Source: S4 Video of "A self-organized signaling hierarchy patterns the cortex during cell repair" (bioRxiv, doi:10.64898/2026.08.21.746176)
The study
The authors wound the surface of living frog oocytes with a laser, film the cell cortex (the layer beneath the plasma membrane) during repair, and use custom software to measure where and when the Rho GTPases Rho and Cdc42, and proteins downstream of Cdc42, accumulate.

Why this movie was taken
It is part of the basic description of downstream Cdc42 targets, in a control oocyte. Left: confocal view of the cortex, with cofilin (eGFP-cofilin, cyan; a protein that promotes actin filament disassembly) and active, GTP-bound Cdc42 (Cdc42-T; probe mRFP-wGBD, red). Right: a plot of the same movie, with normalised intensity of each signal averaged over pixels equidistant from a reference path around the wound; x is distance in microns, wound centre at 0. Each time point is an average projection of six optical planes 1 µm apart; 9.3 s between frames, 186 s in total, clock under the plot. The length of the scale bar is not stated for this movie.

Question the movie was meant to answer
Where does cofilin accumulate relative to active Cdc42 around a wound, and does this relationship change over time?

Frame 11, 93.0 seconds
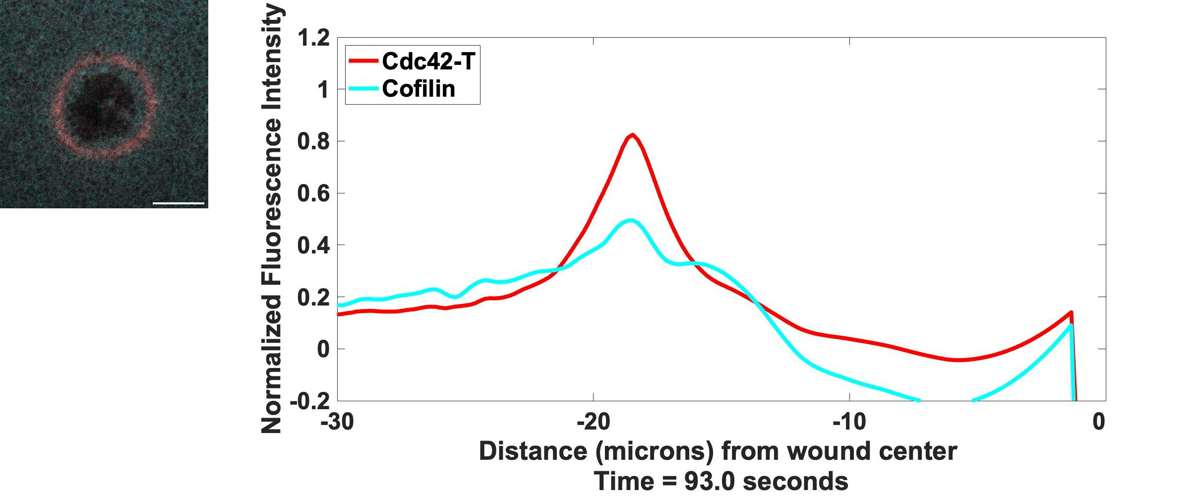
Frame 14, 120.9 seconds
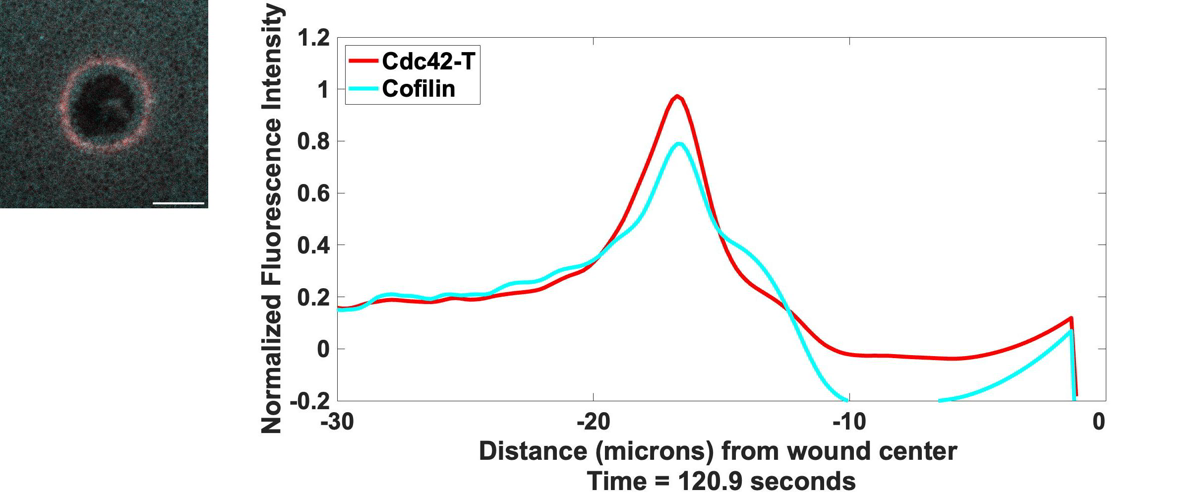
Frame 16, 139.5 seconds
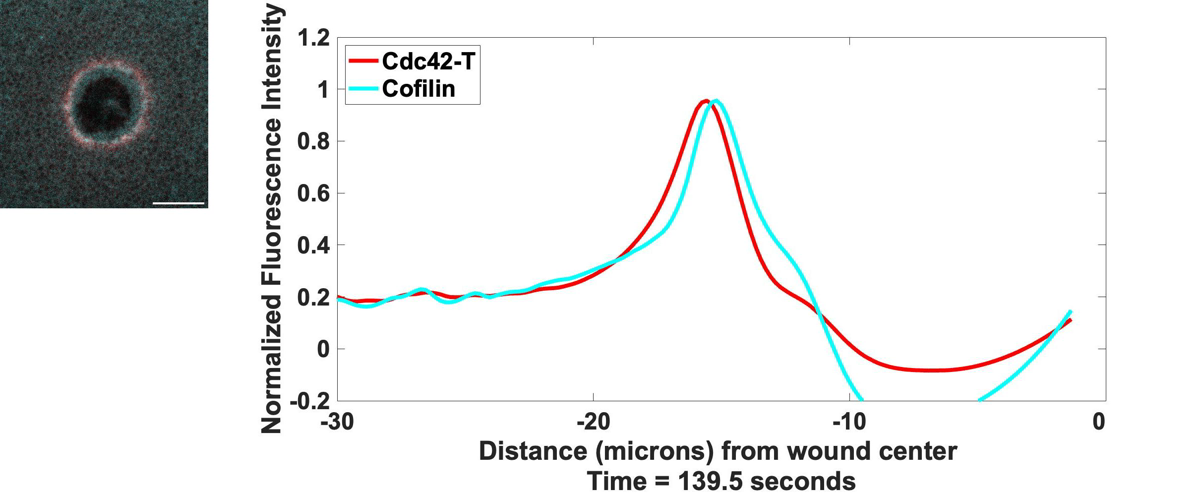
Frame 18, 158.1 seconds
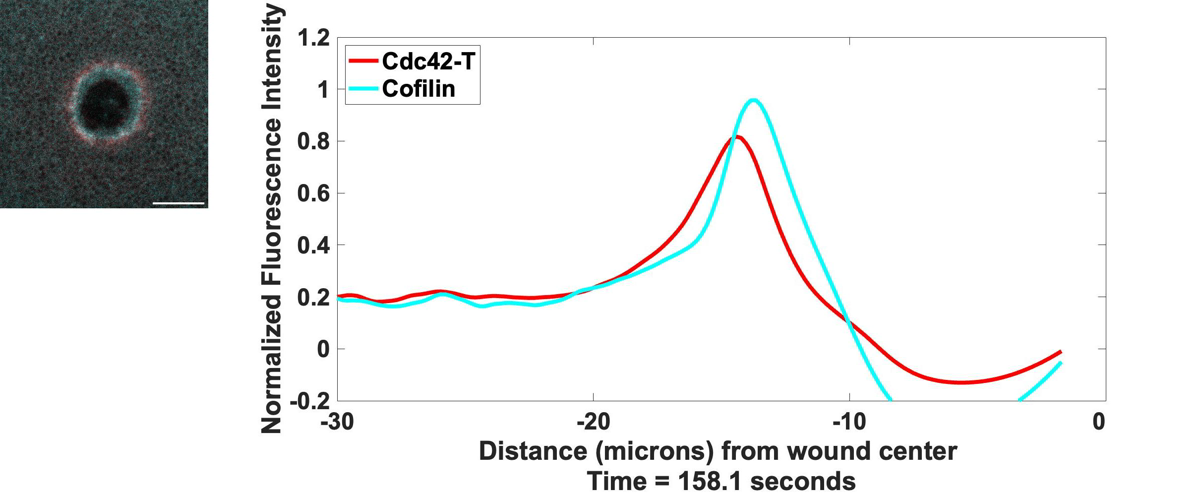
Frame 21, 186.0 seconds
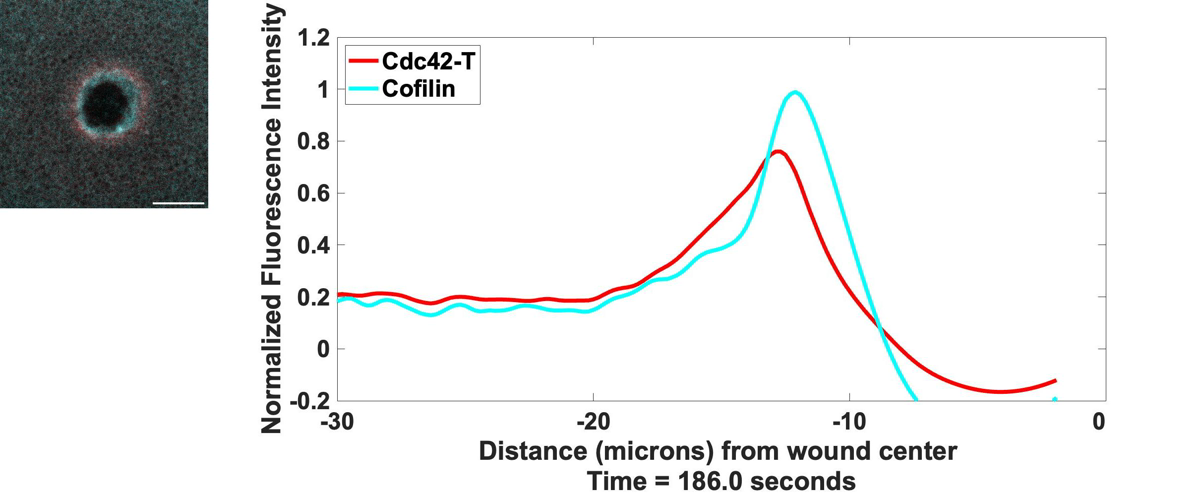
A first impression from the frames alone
Cofilin starts on the Cdc42 peak and then moves to its inner side as the zone travels. In the frames, cofilin and Cdc42-T peaks coincide at 93–121 s. They separate from about 130 s, by about 0.4 µm at 139.5 s and 0.7 µm by 158 s, and the ring images show a cofilin band lining a Cdc42 rim. The offset appears only once the zone is moving, so it looks like something that develops rather than a fixed layout. Inference: cofilin may mark older actin carried inward from where Cdc42 built it, or Cdc42-dependent LIM kinase may keep cofilin off the outer flank.

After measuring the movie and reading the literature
Cofilin shifts to front of Cdc42 ring
Around one healing wound in a frog egg cell, the actin-disassembling protein cofilin peaked on the ring of active Cdc42 and then, over about a minute, shifted to the ring's wound-facing side; this is real, but it is a main result of the source paper, and why it happens for cofilin was not tested.

Closing wounds in frog oocytes are ringed by active Cdc42. The question is whether cofilin, which helps dismantle actin, sits on that ring or beside it.

What was not tested comes first: no experiment on actin flow, Rho suppression or LIM kinase with cofilin can be run from these files, and I found none in the paper. The cause is inference.

The observation itself holds, in the one cofilin wound supplied. Cofilin and Cdc42 peaks coincide within 0.1 µm from 93 to 121 s; cofilin then leads by 0.21 µm at 130 s, 0.38 at 139.5 s, 0.65 at 158 s and about 0.7 to the end. Ring radii measured in the micrograph give the same timing, with the offset toward the wound in 8 of 8 sectors in each of frames 16-21. A colour-channel shift would move opposite sides of the ring oppositely.

Two details of the first reading change. The zone had already travelled about 2.2 µm without an offset, and offset tracks speed only weakly, so movement alone is not enough. And at 37-65 s cofilin formed a broad band nearer the wound before the coincident peak emerged.

In one wound each, Arp2/3, cortactin and p190RhoGAP also come to lead Cdc42 by 0.5-1 µm, which makes a cofilin-specific cause such as LIM kinase unnecessary. Toca-1, on the same green tag, begins on the outer side, which argues against optics. But Toca-1 then drifts inward too, ending near +0.2 µm. All four companion targets thus drift inward relative to Cdc42, so some of the shift may come from Cdc42 spreading backward, or from flow, and I lowered my confidence in the boundary explanation to 65%.

The source paper reports the finding. Its abstract and Results say cofilin starts at or slightly behind the centre and moves to the front of the Cdc42 zone. Fig 4G plots this same wound at 139.5 s and Fig 4H gives 22 wounds, most but apparently not all shifted inward. Fig S4F plots average position over time and S4L repeats it against Pak2. The mean offset is 0.36 µm. The authors link polarisation to the neighbouring Rho zone: cortactin and p190 lose their offset when Rho is suppressed.

Other papers opened place cofilin late in Dictyostelium repair and among ring-translocation factors, without this shift in the passages read.

Verdict: real, developing over time, and already a main result of the source paper. Only the mechanism for cofilin is open.

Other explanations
1. Older actin carried inward by flow (about 17%). For: cofilin's peak moves at 0.071-0.086 µm/s against Cdc42-T's 0.049-0.073 in most intervals while they separate; Toca-1's late inward drift; Rho dependence of cortactin/p190 is also compatible. Against: no offset during about 2.2 µm of earlier travel; weak link to speed; flow would have to outrun the zone. Actin not imaged. 
2. Cdc42-T itself broadens backward and flattens, a change of the reference (about 12% as main cause; likely a contributor). For: Cdc42-T rear tail, falling peak, outer edges diverging twice as much as inner, Toca-1's drift. Against: cofilin's inner edge also gains 0.9 µm on Cdc42-T's; cofilin leads Pak2's peak slightly in one wound (S4L'). 
3. LIM kinase excludes cofilin from the outer flank (about 4%). For: outer flank changes most. Against: Arp2/3, cortactin and p190 shift likewise, so nothing cofilin-specific is needed. Untested. 
4. Channel shift, focus or fluorophore artefact (about 2%). Against: absent earlier in the same movie; inward in all sectors; eGFP-tagged Toca-1 is outward at first; Alexa647-Arp2/3 shifts inward as eGFP targets do. No fluorophore swap for cofilin was found. 
5. Active-Cdc42 probe effect: argued against by the Pak2/cofilin pair, one wound shown.

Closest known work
Nearest: the source preprint itself, 10.64898/2026.08.21.746176 (opened): same finding, same wound plotted, n=22. Nothing is left as new about the shift; small additions are that it starts after the zone is already moving and that the outer flank changes most. 
PMC9497110 (review, passages read): cofilin listed as vital for ring translocation; Xenopus actin treadmilling with GTPase activity greatest at the leading edge. Differs: those passages give no cofilin position relative to Cdc42. 
PMC9564287 (Dictyostelium, passages read): cofilin arrives in the actin disassembly stage; actin assembles independently of cortical flow. Differs: timing only in the passages read. 
PMC11378572 (mast-cell actin waves, abstract only, not opened): ordered recruitment in cortical waves; no cofilin or wounds in the abstract.

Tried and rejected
Channel misregistration: rejected by sectors and by Toca-1's early outward offset; background registration set aside as non-independent. Offset as a simple product of zone speed: r = 0.29, 13 autocorrelated points. 'Absent where it should be': failed in part, since Toca-1 also drifts inward late. Shifts are not smooth: Arp2/3 is +0.22 and +0.12 µm when its ring first appears and dips from 0.41 to 0.22 at frame 24; cortactin falls from 0.64 to 0.52 at the end; p190 jitters early (-0.79 to -0.27). First axis detection failed, repaired in a check. Toca-1 frames 21-25 discarded: the peak passed the search limit.

